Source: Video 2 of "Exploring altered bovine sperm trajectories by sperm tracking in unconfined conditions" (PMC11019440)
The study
The authors film frozen-thawed sperm from one bull in glass capillaries 200 µm deep, much deeper than standard chambers, track the heads with their own MATLAB routine, and compare untreated sperm with sperm given 0.1 nM of the pesticide cypermethrin, at 10, 30 and 60 min.

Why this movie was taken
It is the untreated control at the 30 min time-step, incubated at 37 °C in sperm preparation medium. Single brightfield panel, 20X objective, no fluorescent marker. Recordings were 10 s at 100 frames per second; this is a 1 s cut of 100 frames. Coloured lines are computed head trajectories, not part of the sample; the same lines appear in the first and last frames. Colour gives the class by curvilinear velocity: blue slow (25-80 µm/s), green medium (80-150 µm/s), magenta rapid (above 150 µm/s). No clock or scale bar is visible.

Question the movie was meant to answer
How do untreated sperm swim in a deep capillary at 30 min, in speed, straightness and path shape, and how are they spread among the velocity classes?

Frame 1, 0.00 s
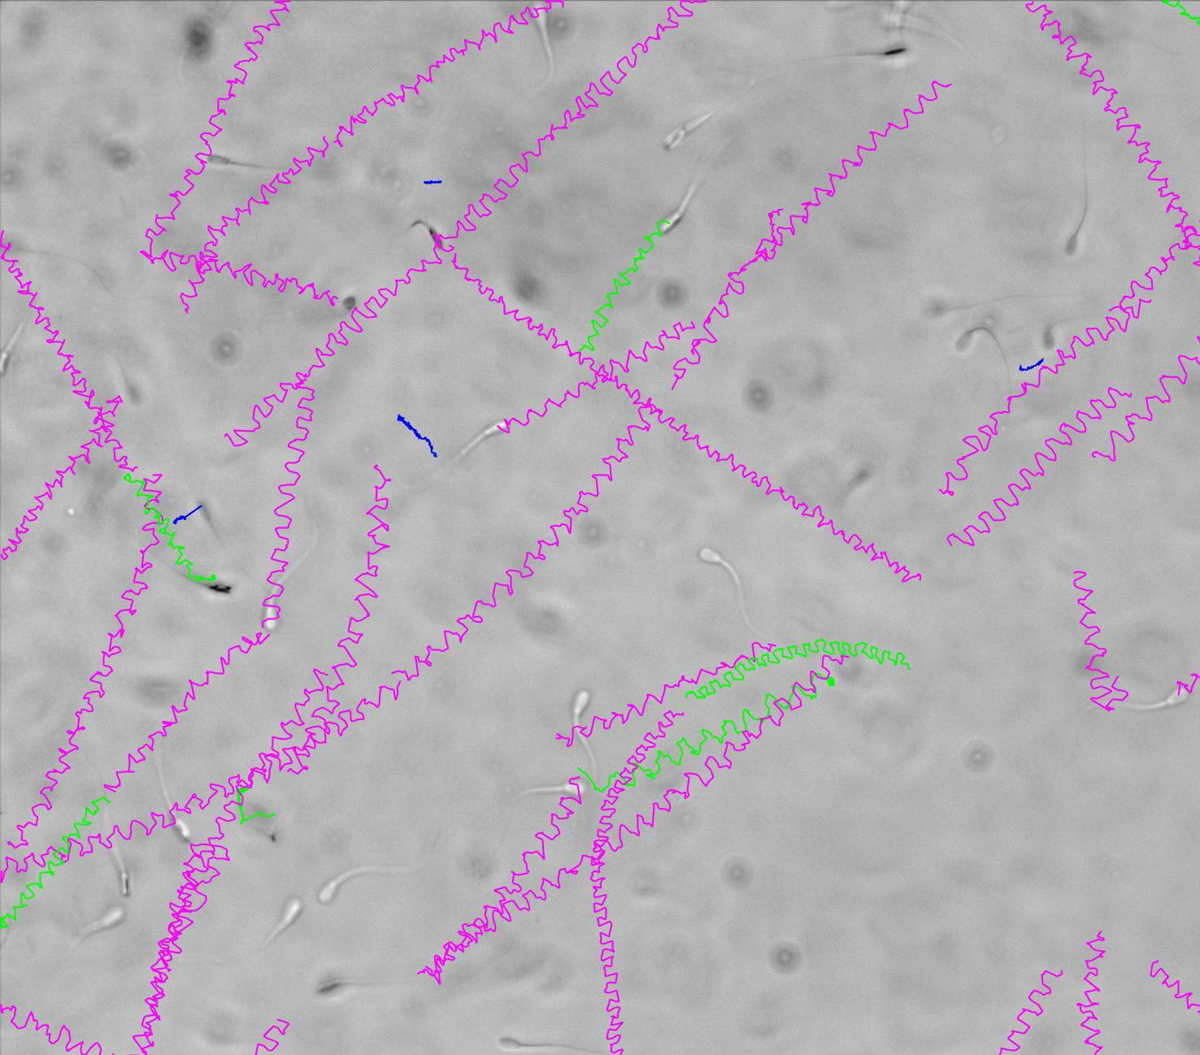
These are bull sperm, each a flat, paddle-shaped head carrying the DNA, a midpiece packed with mitochondria, and a long flagellum. In sperm generally, ATP-driven dyneins slide the axoneme's microtubules, sending bends down the tail; the bends push fluid backward while the head swings from side to side and often rolls. The 200 µm capillary gives the cells room to swim in three dimensions, and the experiment asks how fast and straight untreated sperm go after 30 min at 37 °C, as the baseline for cypermethrin.

The population holds vigorous swimmers: most computed paths fall in the rapid class, a minority in the medium class, and only a few short ones are slow. Most paths are long, fairly straight zigzags, with a few gently arced, which suggests activated, progressive swimming rather than the erratic thrashing of hyperactivation. Because curvilinear velocity includes the head's swing, forward progress is slower than the class implies. Broad pale heads beside narrow dark ones probably show cells face-on and edge-on, while blurred heads lie at other depths. Several sharp heads carry no path; they may be immotile after freeze-thawing or excluded by the tracker, and a still frame cannot tell which.

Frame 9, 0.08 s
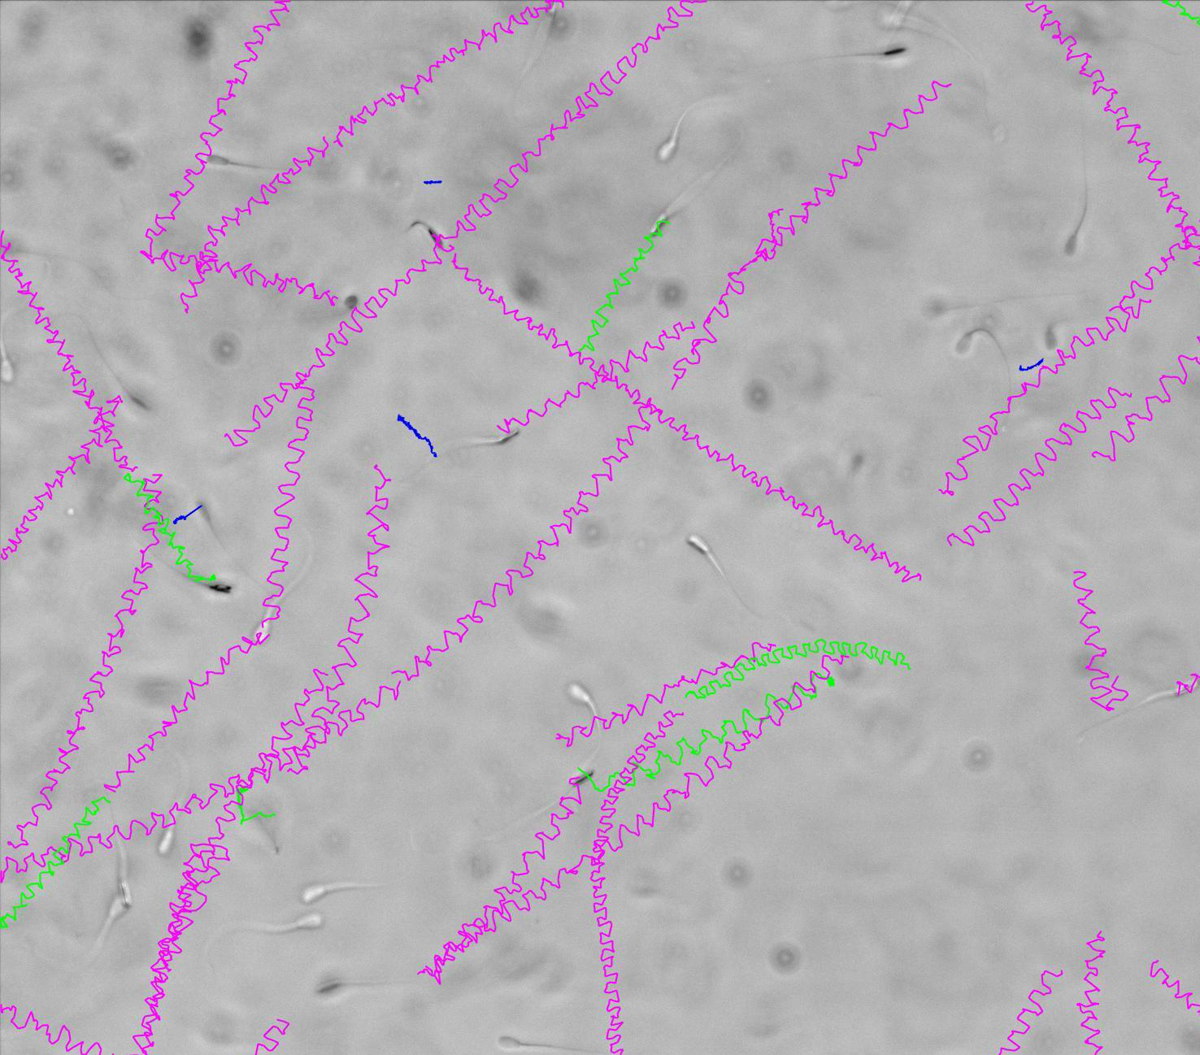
Flagellar beating is driving these sperm forward while their heads swing and turn, all within less than a tenth of a second. The clearest swimmer, near the centre, advances head first by about half a head length as its tail alternates between curved and nearly straight. Its head flickers from broad and pale to narrow and dark, then back and dark again, which fits a flat head rolling about its long axis. A change in focal depth could add to this flicker. Another pale head below it pivots widely from one side to the other while its mean course gains about as much, so the side-to-side swing behind the zigzag paths is now directly visible.

Neither of these cells carries a path, so the earlier question is partly settled: some untracked sperm are motile and were missed or excluded. Others, including one with a bent tail, stay put and are probably immotile, perhaps from freeze-thaw damage, although this interval is too short to be sure.

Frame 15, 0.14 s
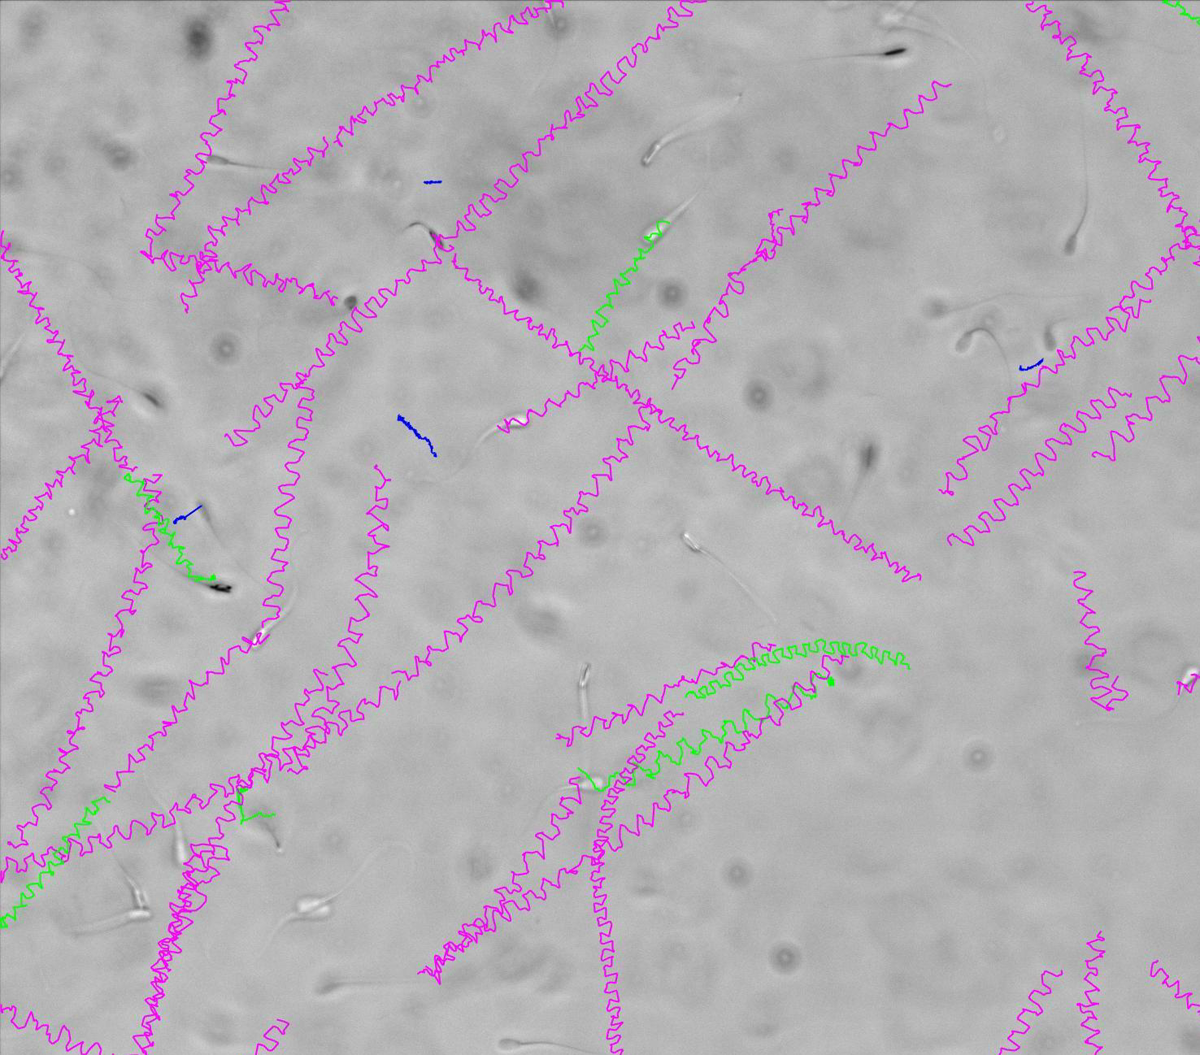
The sperm keep rolling and beating, and the lower of the two untracked cells shows how swing and progress mix: it gains about half a head length in 0.06 s while its head turns from a broad, leaning face to a narrow, upright edge. The central swimmer barely advances in the same time while its tail bends and straightens. Its head goes dark and narrow at 0.09 s and again at 0.13 s, with a broad, pale view between; such a regular return favours rolling or rocking over drift through focus.

Toward the lower edge, two pale sperm meet from opposite directions, and their heads overlap from about 0.11 s without either stopping. They may be at slightly different depths.

One rapid-class cell and one medium-class cell advance along the starts of their paths. The rapid cell gains only about half a head length, so much of its curvilinear speed is probably side-to-side swing. Several other sperm, including the bent-tailed one, still hold position, strengthening the case that they are immotile or stuck.

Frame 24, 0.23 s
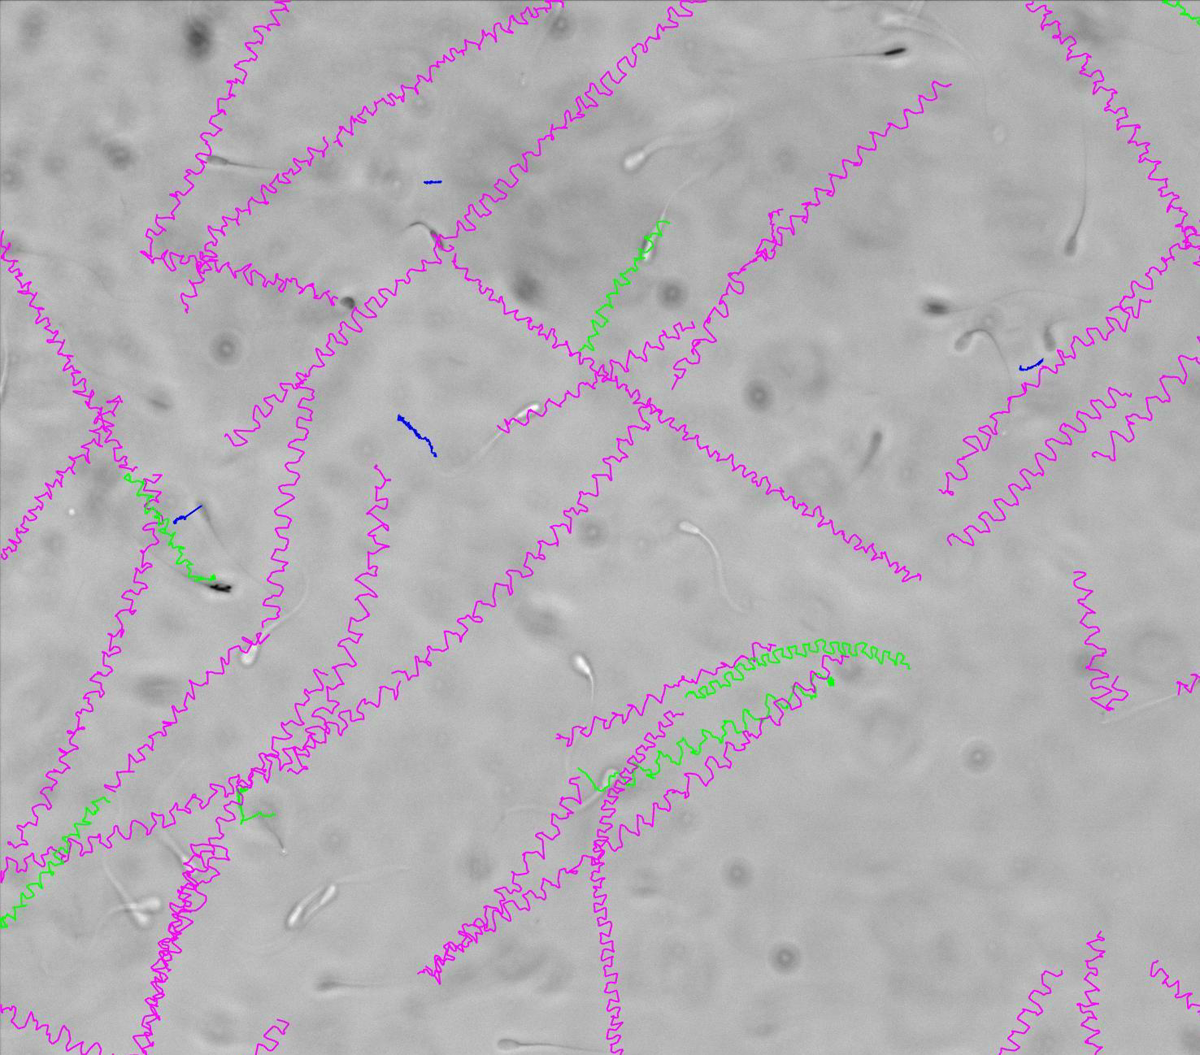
The sperm keep turning flagellar bends into forward movement, and one untracked cell now shows a large part of the swing. Its head axis tilts from steep at 0.16 s to nearly crosswise by about 0.19-0.22 s as its tail sweeps round, then starts to swing back, while it advances over half a head length. If that is about half a cycle, the head swings at roughly 8-10 Hz.

Three tracked cells, two rapid and one medium, also gain roughly half a head length. With a bull sperm head of about 9 µm (PMC9832681), that is very roughly 50 µm/s of net progress, so swing must supply much of the rapid cells' curvilinear speed. Another swimmer leaves the field, trailing its tail.

Deeper in the capillary, a blurred swimmer darkens at about 0.15 s and becomes a sharp, narrow rod at 0.19-0.20 s, with broad, faint views before and after, so its flat head is probably turning edge-on repeatedly rather than just crossing the focus. The bent-tailed cell and several others remain in place.

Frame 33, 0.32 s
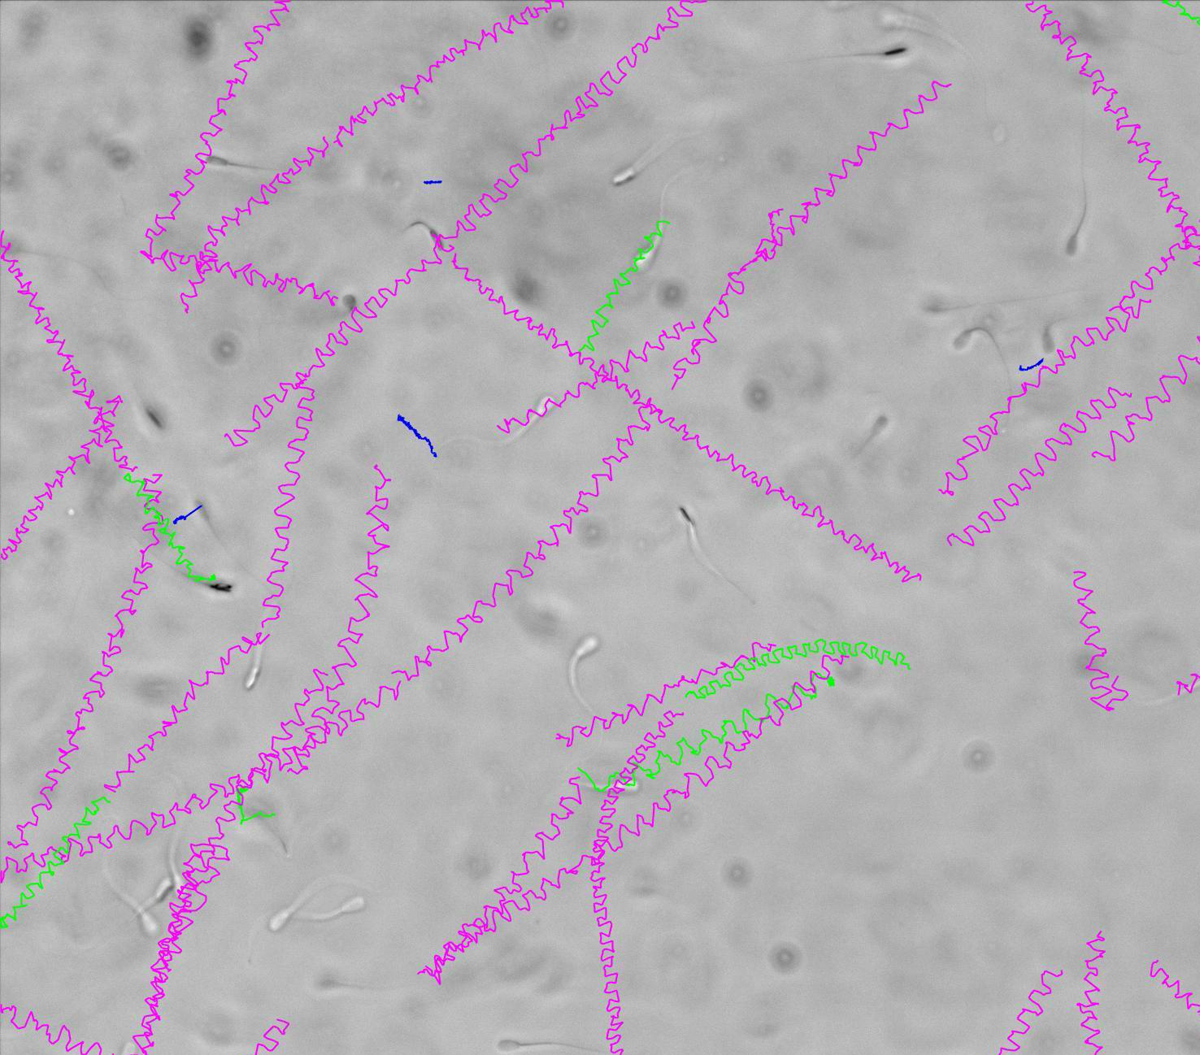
The sperm complete whole head swings here, and the untracked cell whose axis swung crosswise, above the medium-class path, now shows a fuller cycle. Its head returns to steep at 0.26 s and is crosswise again by about 0.30 s, while the cell advances about two-thirds of a head length. Counted from its last crosswise position, that gives roughly 0.09 s per swing, or about 11 Hz, slightly above my first estimate.

Flat heads turn at a related pace. One rapid-class cell darkens at 0.24 and 0.30 s, and another is narrow at 0.26 and about 0.33 s. If each full roll gives two edge-on views, they roll at about 7-9 Hz, but rocking once per swing could look similar.

The two pale heads that met also draw apart, their tails still overlapping: two sperm swimming in opposite directions, each driven by its own flagellum. The bent-tailed cell and several others still do not move.

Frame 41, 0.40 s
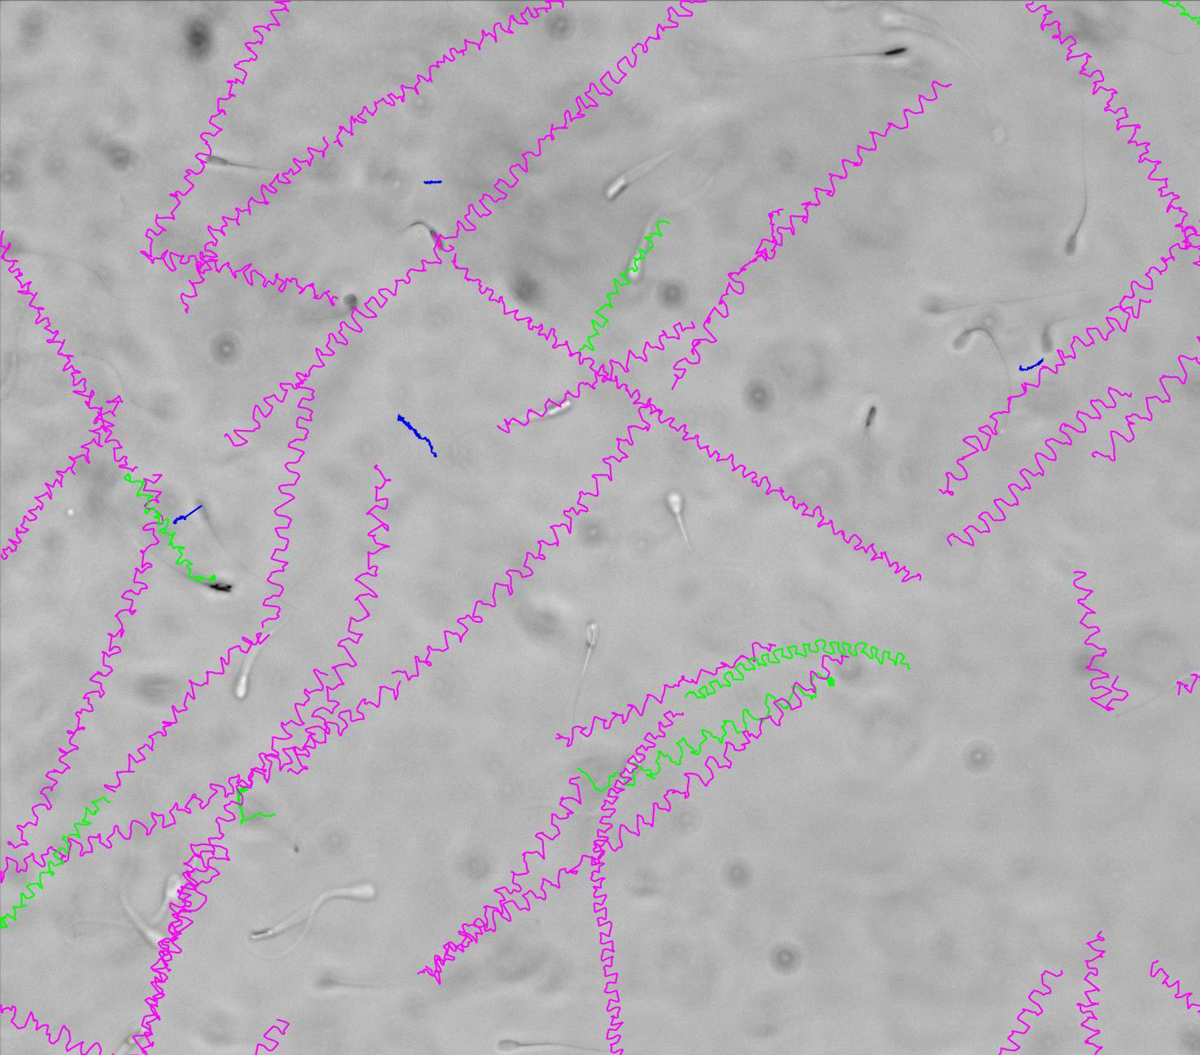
The flagella keep the heads swinging steadily, now followed through another cycle. The untracked cell above the medium-class path has its head crosswise just before 0.32 s, steep by 0.35 s and nearly crosswise again by 0.39 s, so its swing repeats about every 0.09 s. That supports roughly 11 Hz, each swing adding a small forward step.

Head turning looks faster than my earlier estimate in some cells. One untracked swimmer near the centre is edge-on at 0.32 and 0.36 s, and another, to its upper right, at about 0.35 and 0.40 s. If a full roll gives two such views, they turn at about 9-12 Hz, close to one roll per swing; rocking is still possible. Below them, a third sperm straightens its curved tail as it advances about half a head length.

The two sperm with overlapping tails separate further, supporting opposite swimming directions. The bent-tailed cell stays still, as does a dark head at the end of a medium-class path, where the tracker may have joined two cells.

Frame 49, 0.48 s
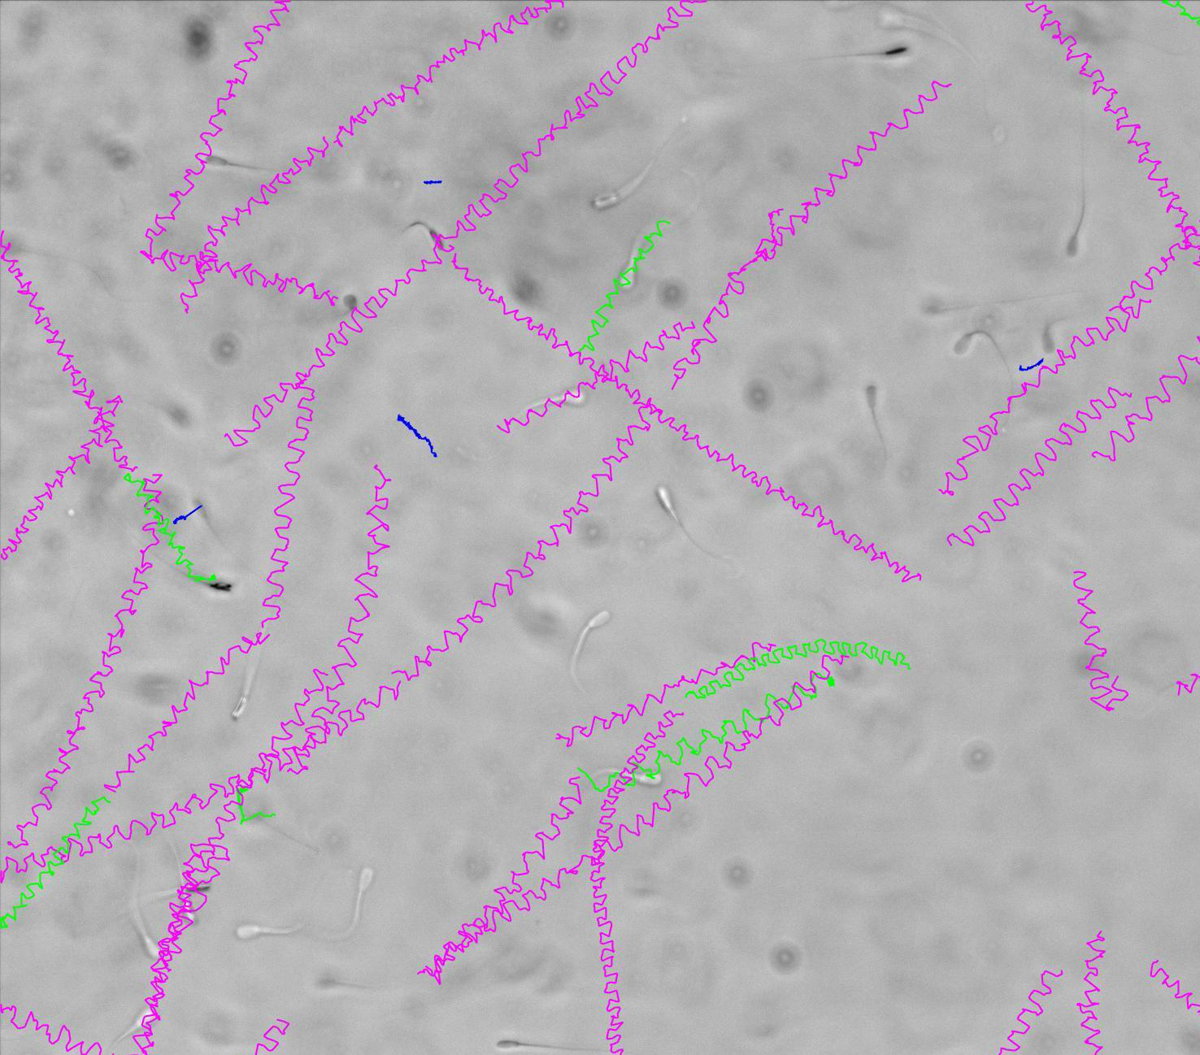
The sperm drive and steer their heads with reversing flagellar bends, and the lowest of the three untracked swimmers near the centre shows the coupling most clearly. Its head leans one way with the tail bowed at 0.43-0.44 s, passes upright with the tail nearly straight at 0.45 s, then leans the other way as the bow reverses by 0.47-0.48 s. This half takes about 0.05 s, yet the head last leaned this way at about 0.33 s, so the whole cycle lasts near 0.15 s, or 6-7 Hz, with uneven halves. The cell gains only about half a head length.

Its head is narrow around 0.41 and 0.45 s, in mid-swing, but broader when leaning. Face turning therefore follows the swing in this cell, at about two edge-on views per cycle. The sperm to its upper right repeats edge-on views on a similar schedule; full rolling and rocking remain indistinguishable.

The separating pair now have clearly distinct tails, and one has swung from crosswise to steep, so each beats independently. The bent-tailed cell remains still.

